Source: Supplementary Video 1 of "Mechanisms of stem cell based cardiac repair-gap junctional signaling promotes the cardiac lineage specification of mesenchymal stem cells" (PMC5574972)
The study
The authors isolate human bone marrow stem cells, transplant them into infarcted mouse hearts, and co-culture them with neonatal mouse cardiomyocytes to study how the two cell types interact, including through gap junctions.

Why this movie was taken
It is part of the calcium imaging of co-cultures of human mesenchymal stem cells (MSCs) and cardiomyocytes from neonatal NMRI mice. The MSCs are transfected with GFP so they can be told apart. All cells were loaded with X-Rhod-1, a dye whose red fluorescence increases when it binds calcium. Live confocal imaging at 37 °C and 5% CO2. Three panels show the same field: left, GFP (green, the MSC); middle, X-Rhod-1 (red); right, overlay, where the GFP-labelled cell appears yellow. No drug or knockdown is mentioned for this movie. The paper's intensity measurements cover 30 s, but the frame interval and duration of this movie are not stated, and no clock or scale bar is visible.

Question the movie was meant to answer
Does the X-Rhod-1 signal change over time in the GFP-labelled stem cell and in the surrounding cells, and if so, how do they compare?

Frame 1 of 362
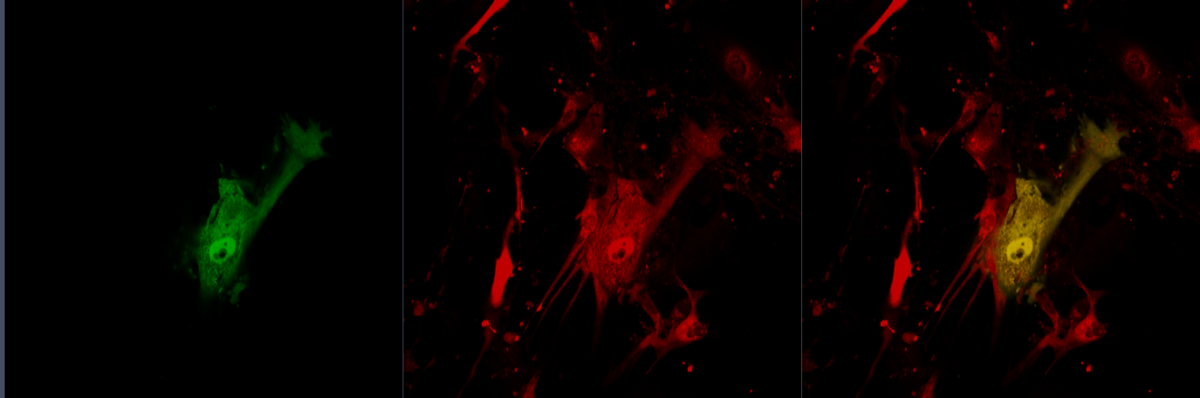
A human mesenchymal stem cell is sharing a culture with neonatal mouse heart cells, and the experiment asks whether its calcium follows theirs. In a beating cardiomyocyte, each action potential opens L-type channels, the entering calcium triggers release from the sarcoplasmic reticulum, and SERCA and Na⁺/Ca²⁺ exchange then clear it. MSCs lack that machinery in mature form, but in other work they express connexins and can couple electrically to cardiomyocytes; some also make slower, IP3-driven calcium oscillations of their own (PMC4203723). Timing relative to the neighbours is therefore the informative readout.

Here the GFP-positive MSC is spread and well attached, with a broad body and one long process ending in a ruffled, lamella-like fan. GFP fills its cytoplasm and nucleus but is excluded from the nucleoli. Its X-Rhod-1 signal follows the GFP pattern so closely that part of it may be GFP bleed-through, which would dilute any calcium change. Unlabelled cells lie against its flank, close enough for junctions, though contact alone does not show coupling. They are probably cardiomyocytes, with some fibroblasts likely; no striations identify them. The very bright spindle-shaped cell nearby may hold high calcium or simply more dye, because X-Rhod-1 is not ratiometric. This frame gives only a baseline: whether any cell is resting or mid-transient depends on what changes next.

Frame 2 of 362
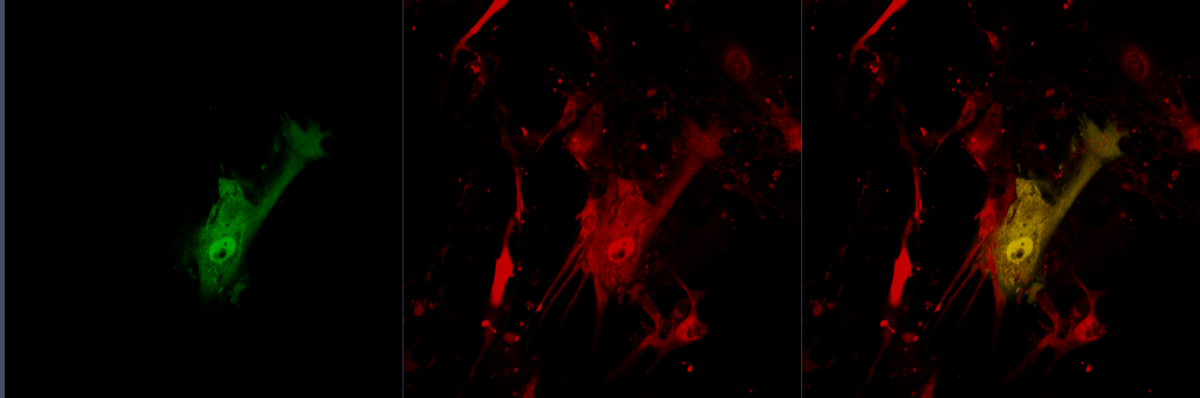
Two unlabelled cells are clearing calcium. In the cell beyond the MSC's fan-shaped process, X-Rhod-1 fades in the cytoplasm beside the nucleus, and only a small raised patch remains, now closer to the nucleus. Such a shift would fit a band of calcium release moving through the cell rather than a uniform transient, though one step is thin evidence. If this cell is a cardiomyocyte, SERCA is returning the calcium to the sarcoplasmic reticulum and Na⁺/Ca²⁺ exchange is expelling the rest. A branching cell, one cell away from the MSC's body, also dims by about 6%, probably the tail of its own transient.

The MSC shows no matching change: X-Rhod-1 falls by less than 1% in its body, nucleus and process, as does GFP. The cells directly along its flank and the bright spindle-shaped cell also hold steady. So there is no sign yet of shared calcium signalling between the MSC and these cells, but a single interval does not rule out coupling. Repeated rises in the two active cells would support beating.

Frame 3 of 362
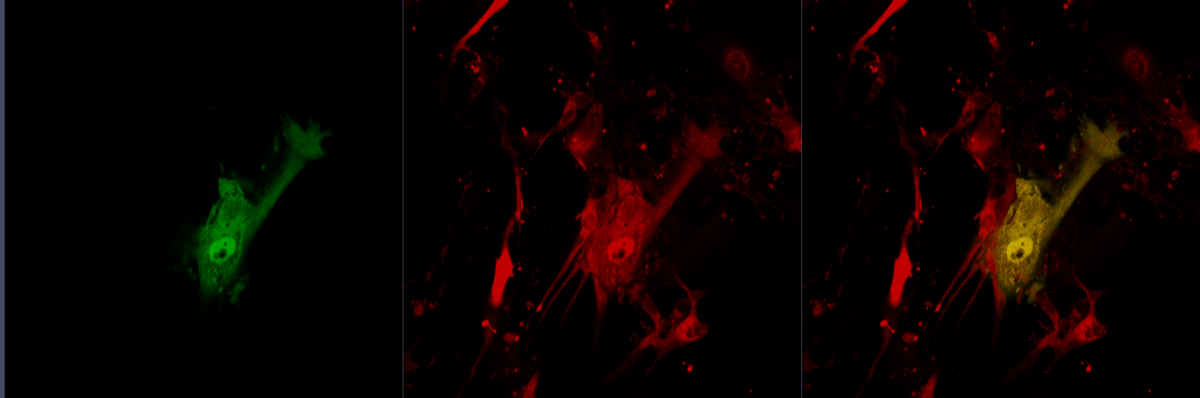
A cell at the far edge of the culture view, well away from the MSC, fires a calcium transient: its X-Rhod-1 rises by about half within one frame. A jump that fast and large fits excitation-driven entry and store release in a cardiomyocyte, although no striations confirm its identity. The rise fills the cell, so calcium rather than a shift of its outline is the likelier cause.

The other cells are between events. The branching cell has returned to its resting level, and the cell beyond the MSC's fan is still settling after its earlier raised phase. The MSC's X-Rhod-1 is unchanged in its cytoplasm, nucleus and long process, and its fan has not moved. The unlabelled cells pressed against its flank are also quiet. The spindle-shaped cell is so uniformly bright that its signal may be saturated, which could hide a calcium rise. A neighbour in the culture has therefore fired without a simultaneous MSC response, but it is too far away for this to test coupling.

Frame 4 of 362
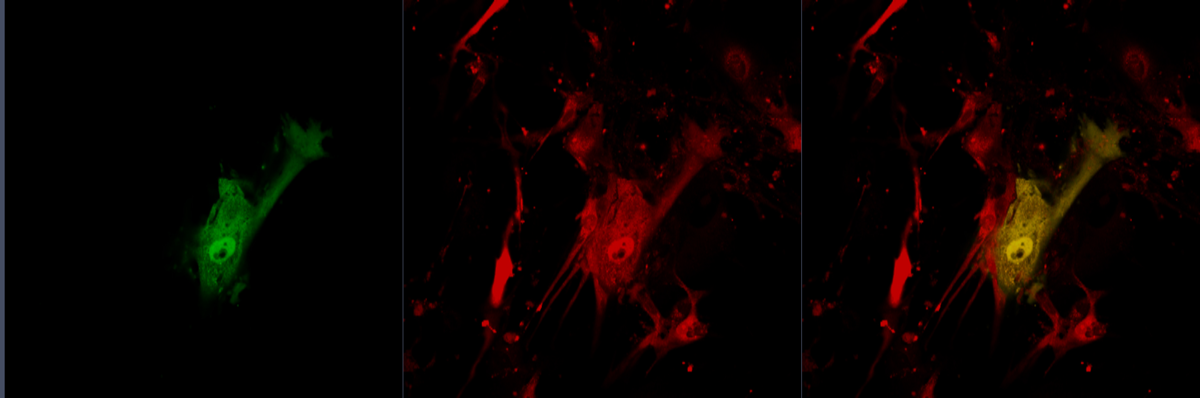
The heart-cell network beats: several unlabelled cells raise their calcium together in this one frame. X-Rhod-1 climbs by about 24% throughout the branching cell and about 13% in the tail of the cell beyond the MSC's fan, with a smaller rise of 1–2% in the cells against the MSC's flank. A cell lying off the other end of the MSC's body brightens in part. The cell at the edge of the view, which fired one frame earlier, is already recovering, so excitation probably spreads through the culture in sequence. Cells joined by gap junctions would behave this way; a shared mechanical trigger is less likely but not excluded.

The MSC is pulled by the beat. Its fan shifts outward, away from its body, by roughly 0.2% of the cell's length, and GFP shows the same displacement, so this is movement. X-Rhod-1 averaged over its body stays within about 1%. Along the flank the small X-Rhod-1 rise reaches the MSC's margin, where the neighbours overlap it and the source cannot be assigned. The MSC therefore follows the beat mechanically, without a calcium transient like its neighbours'.

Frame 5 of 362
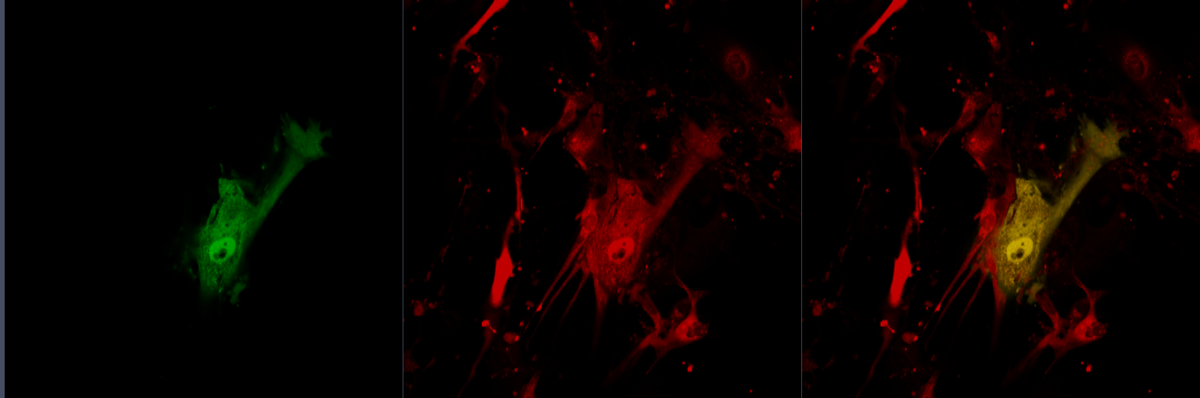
The heart cells are clearing calcium after their beat. X-Rhod-1 in the branching cell has fallen from about 24% to 10% above rest, and the edge cell and the tail of the cell beyond the MSC's fan are back at or within about 1% of rest. Recovery within one or two frames fits active removal, by SERCA and Na⁺/Ca²⁺ exchange if these are cardiomyocytes. A small part of the cell off the far end of the MSC's body stays bright, so calcium there or that cell's movement is still settling.

The MSC's fan has relaxed to its starting place, as expected if it is pulled by contracting neighbours and springs back when they relax. X-Rhod-1 in its body, nucleus and process changes no more than GFP does, and GFP does not report calcium. No delayed rise follows the neighbours' transient in this first frame after it. Part of the MSC's steady signal may come from dye held in organelles, since rhod-type dyes often collect in mitochondria, or from GFP bleed-through; either could mute a small cytosolic rise.

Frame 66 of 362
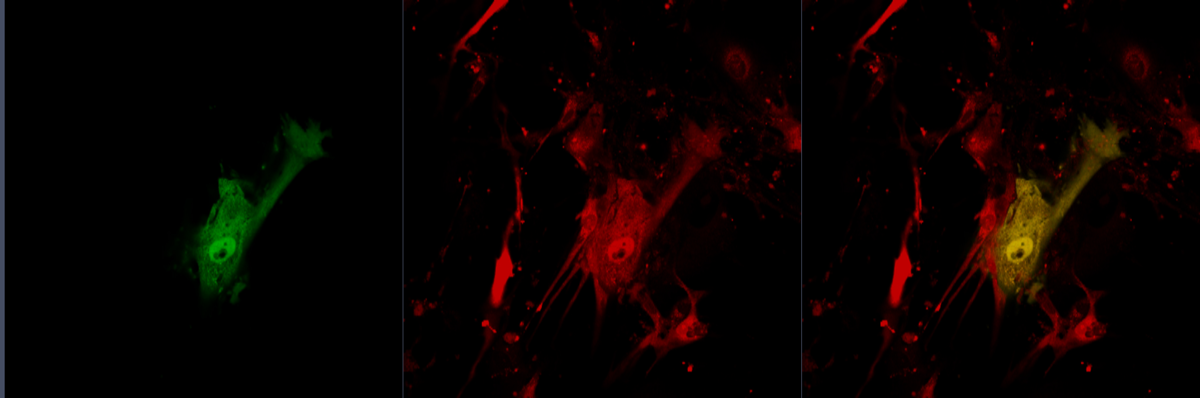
The heart cells beat regularly throughout this interval. The branching cell fires 16 more calcium transients, one about every 3.7 frames, each raising X-Rhod-1 by about 17% and then clearing. The edge cell usually peaks about one frame earlier, and the cells along the MSC's flank rise by about 1% with each beat. A steady shared rhythm across separate cells makes them probably coupled cardiomyocytes.

The cell beyond the MSC's fan does more than follow. Its tail rises with the network, while bands of raised calcium reach the region around its nucleus only about six times, some having crossed the cell from the tail one or two frames after a beat. That looks like store release spreading by calcium-induced calcium release.

The MSC's fan is tugged outward and springs back with nearly every beat, and its GFP records the same motion. X-Rhod-1 in its body and nucleus shows no beat-sized transient. Both X-Rhod-1 and GFP in the MSC have faded by about 2%, so bleaching or slight focus drift is under way rather than a calcium change.

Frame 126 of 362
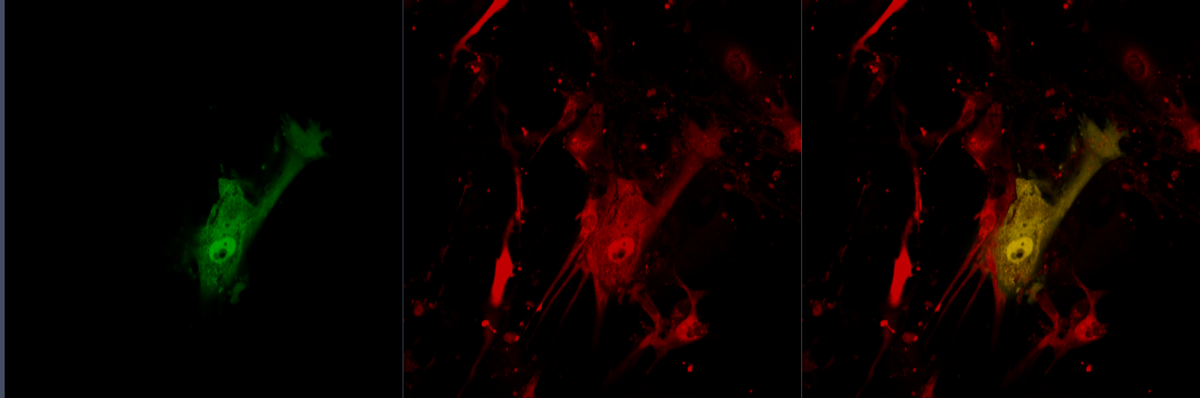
The heart-cell network keeps the same rhythm, with 17 beats in this interval. The branching cell's rises average about 15%, slightly smaller than before. The last frames show the sequence: the edge cell fires first, at frame 124; one frame later the branching cell rises by about 16%, the flank cells rise slightly and the tail of the cell beyond the MSC's fan rises by about 12%. At frame 126 a weak calcium signal appears nearer that cell's nucleus while the branching cell is recovering. Five stronger rises reached the nucleus during the interval. One near frames 105–107 ran from the nucleus toward the tail, so release can start at either end.

The MSC is stretched outward at its fan with each beat and recoils, without a beat-sized X-Rhod-1 transient. Its X-Rhod-1 and GFP have both declined by about 4% since the start, which fits bleaching or focus drift. Contraction of the neighbours clearly reaches this cell as force; the frames do not show calcium following. A very faint, flat cell beside the MSC's process remains close to the detection limit, so small transients there would be hard to judge.

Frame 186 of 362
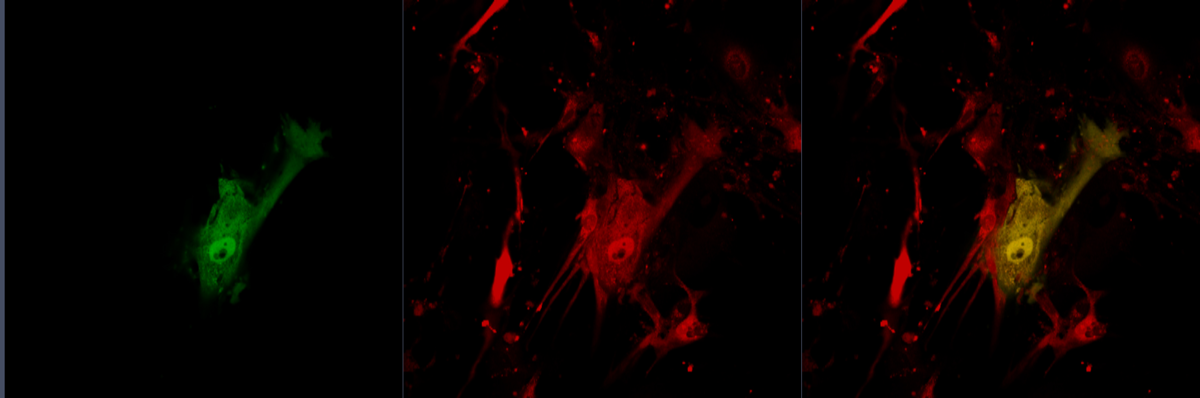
The heart cells are still beating at an unchanged pace about halfway through the movie, with 16 beats in this interval. Their calcium rises are shrinking, though: the branching cell now averages about 12% per beat. In the last frames the edge cell rises by about 13% at frame 184 and the branching cell by about 8% at frame 185, and both are close to rest at frame 186. A steady rate with smaller signals means that pacing persists; less store release, dye damage or a change of focus could each shrink the signal. The cell beyond the MSC's fan sends raised calcium to its nucleus four times, near frames 131, 151, 163 and 179, mostly starting away from the nucleus.

The MSC's fan is still pulled with each beat, while X-Rhod-1 in its body and nucleus changes no more than GFP. Both have declined by about 5% since the start, so the slow loss is not specific to calcium. No slow MSC rise appears in this interval. In other work, human adipose MSCs oscillated about every 82 s on average (PMC4999807), so a short recording could fall between two such events and its stores need not be inactive.

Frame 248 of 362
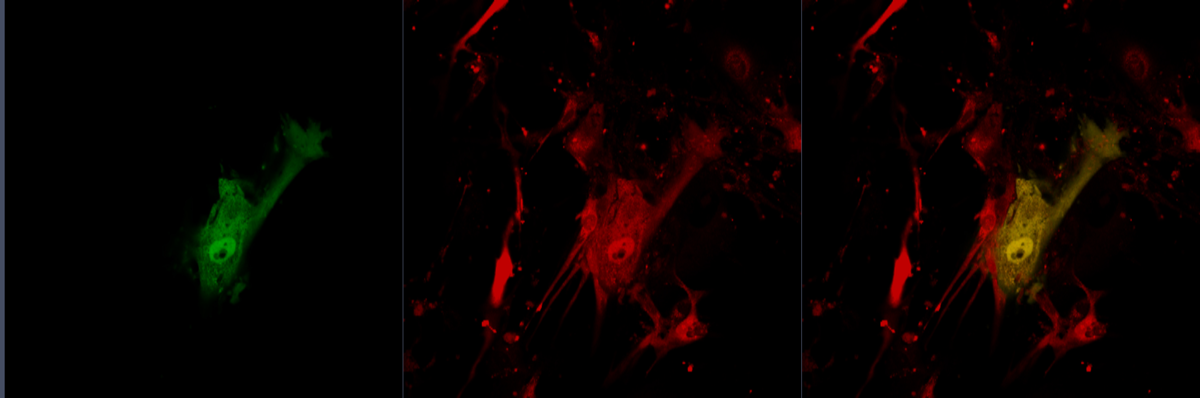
The heart-cell rhythm continues, with 17 beats in this interval at the same spacing, while the branching cell's calcium rises have shrunk to about 9%. The last frames contain one full beat: the edge cell rises by about 31% at frame 246, the branching cell by about 8% and the tail of the cell beyond the MSC's fan by about 11% at frame 247, and all are near rest at frame 248. That distant cell shows four rises around its nucleus, near frames 198, 212, 223 and 241. Most begin nearer the tail and arrive a frame or two later, which supports spreading release.

The MSC's fan is pulled outward with almost the same reach as at the start, so contraction has not weakened in step with the calcium signal. That makes dye loss or phototoxic dye effects more plausible than failing excitation, but it does not settle the cause. X-Rhod-1 and GFP in the MSC have both faded by about 7%, with no transient. If the movie covers about 30 s, as the paper's measurements do, each beat lasts about 0.3 s, or roughly 3 per second, a plausible rate for cultured mouse heart cells.

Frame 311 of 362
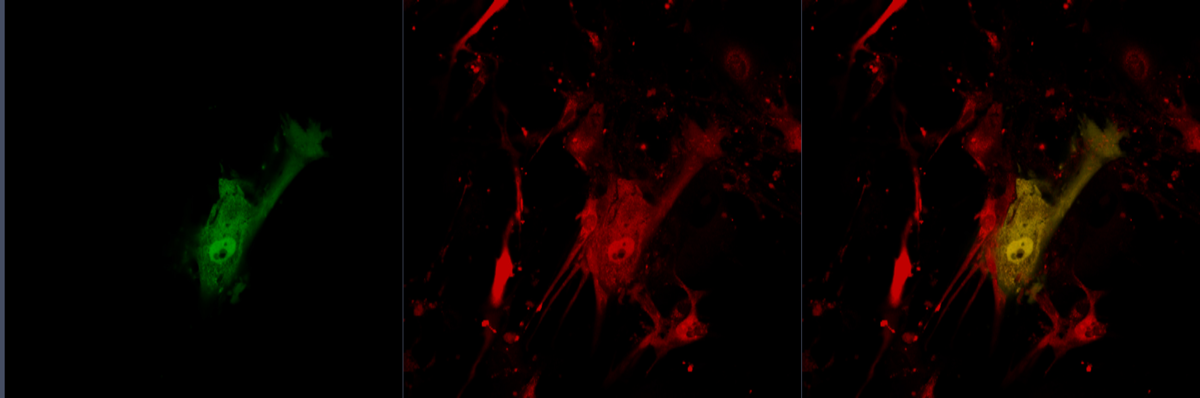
The cell beyond the MSC's fan fires one of its large calcium waves at the end of this interval. At frame 308 X-Rhod-1 around its nucleus is about 33% above rest; at frame 309 the bright patch has moved across the nucleus, and by frame 311 it has nearly cleared. Only three such waves occurred here, near frames 256, 282 and 308. The rest of the network did not slow: it beat 17 times. So fewer beats now lead to release that reaches the nucleus, perhaps because its stores refill less completely or its release sites have become less excitable.

An ordinary beat follows directly: the edge cell rises by about 25% at frame 309 and the branching cell by about 5% at frame 310. The branching cell's rises average about 7% in this interval. The MSC shows no X-Rhod-1 rise after the distant wave or the beat, although its fan is again tugged outward at frame 310. The wave passing close to the MSC's fan without a visible response suggests that little calcium signal crosses there, but a small or masked one remains possible. X-Rhod-1 and GFP in the MSC have both faded by 8–9%.

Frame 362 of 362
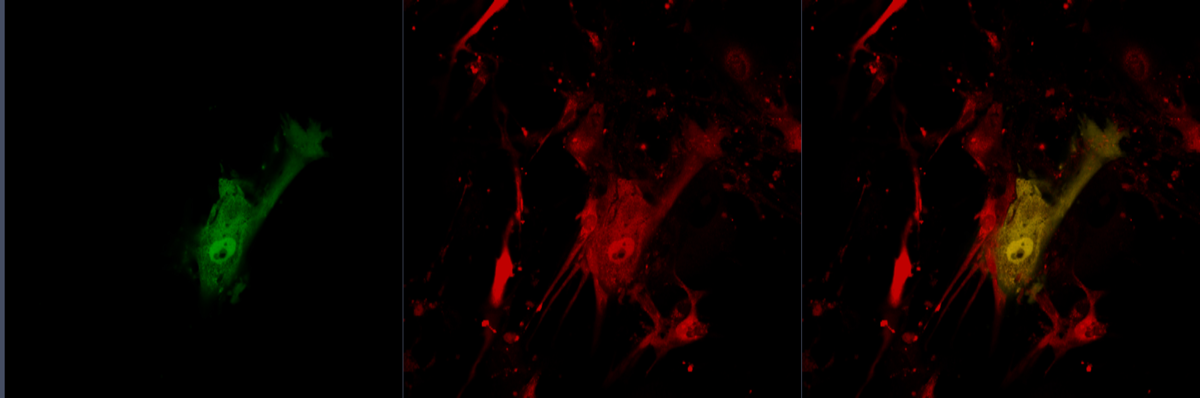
The heart cells are still beating as the recording ends. The edge cell rises by about 30% at frame 361, and in the last frame the branching cell is about 3% and the tail of the distant cell about 9% above rest. Thirteen full beats came before this one in the interval, with spacing essentially unchanged from the start, although the branching cell's rises have shrunk to about 5%. The cell beyond the MSC's fan sent a full wave to its nucleus only once, near frame 339; other rises, such as that near frame 355, faded before reaching it.

The MSC ends without a detectable calcium transient of its own. Its fan was pulled outward again at frame 361, and X-Rhod-1 in its body, nucleus and process varies no more than GFP does. Both signals are about 9–10% lower than at the start, which fits bleaching or focus drift.

The neighbours are thus rhythmically active and the MSC is mechanically driven by them. This does not show that the MSC is uncoupled: gap junctions could carry current without enough calcium to detect, and bleed-through or overlap with the flank cells could hide a small signal.

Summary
The heart cells around the MSC beat together throughout the movie. A branching unlabelled cell fired about 97 X-Rhod-1 transients, one every 3.7 frames, with hardly any change in rate. A cell at the edge of the view kept the same rhythm about one frame earlier, and the cells along the MSC's flank rose by about 1% with each beat. This shared rhythm makes them probably cardiomyocytes joined by gap junctions, though no striations confirm it. If the movie lasts 30 s, the rate is about 3.3 beats per second. The branching cell's rises shrank from about 17% to 5%.

The cell beyond the MSC's fan behaves differently. Its tail rises with the network, but raised calcium reached its nucleus only about two dozen times. These events often crossed the cell in one to three frames after a beat, as expected if release at one site triggers the next.

The MSC is moved by the beat: its fan is pulled outward by roughly 0.2% of the cell's length and recoils. Its calcium shows no comparable transient. Its X-Rhod-1 and GFP both faded by about 10%, which fits bleaching or focus drift.

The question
X-Rhod-1 changed repeatedly in the surrounding cells, by 5–17% per beat on average in the branching cell and by 20–40% in the edge cell. In the MSC, X-Rhod-1 averaged over the whole cell varied by only 0.1–0.2% with the beat, and GFP varied as much, so movement explains most of it. The X-Rhod-1-to-GFP ratio changed by about 0.05% over the whole cell and up to about 0.3% in the moving fan. Slight beat-locked X-Rhod-1 rises along the MSC's flank margin cannot be assigned, because active neighbours overlap it. The MSC may carry a very small signal, but not one like its neighbours'. Its X-Rhod-1 pattern closely follows GFP, so bleed-through may dilute a real change. Electrical coupling remains undecided, since current can pass without a calcium rise.

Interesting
The distant cell's waves became rarer while the network's beat did not slow: about ten reached the nucleus in the first third of the movie, seven in the second and four in the last. I am confident of this, but not of its cause; incomplete store refilling or light damage are possible. Most waves ran from tail to nucleus, a few the other way, as near frames 105–107 and 130–132. Fast line scans with ryanodine- or IP3-receptor blockers would test the mechanism.

Early on, the larger rises in that cell's tail came at every second beat. This could be calcium alternans, but fewer than four frames per beat makes me only moderately sure. Faster imaging would settle it.

The MSC's outward pull stayed nearly the same while the branching cell's calcium signal shrank about threefold. Contraction therefore persisted, so dye loss or dye damage may explain the shrinkage better than failing beats. The pull looks passive, because no MSC transient precedes it. In other work, prolonged stretch triggers calcium oscillations in MSCs but brief stretch does not sustain them (PMC4203723). Blocking contraction with blebbistatin, with a dye spectrally clear of GFP, would separate force from gap-junction signals.

The MSC's nucleus has stronger X-Rhod-1 signal than its cytoplasm. GFP also brightens there, so bleed-through or dye accumulation is likelier than higher nuclear calcium. GFP cells without dye would test this.

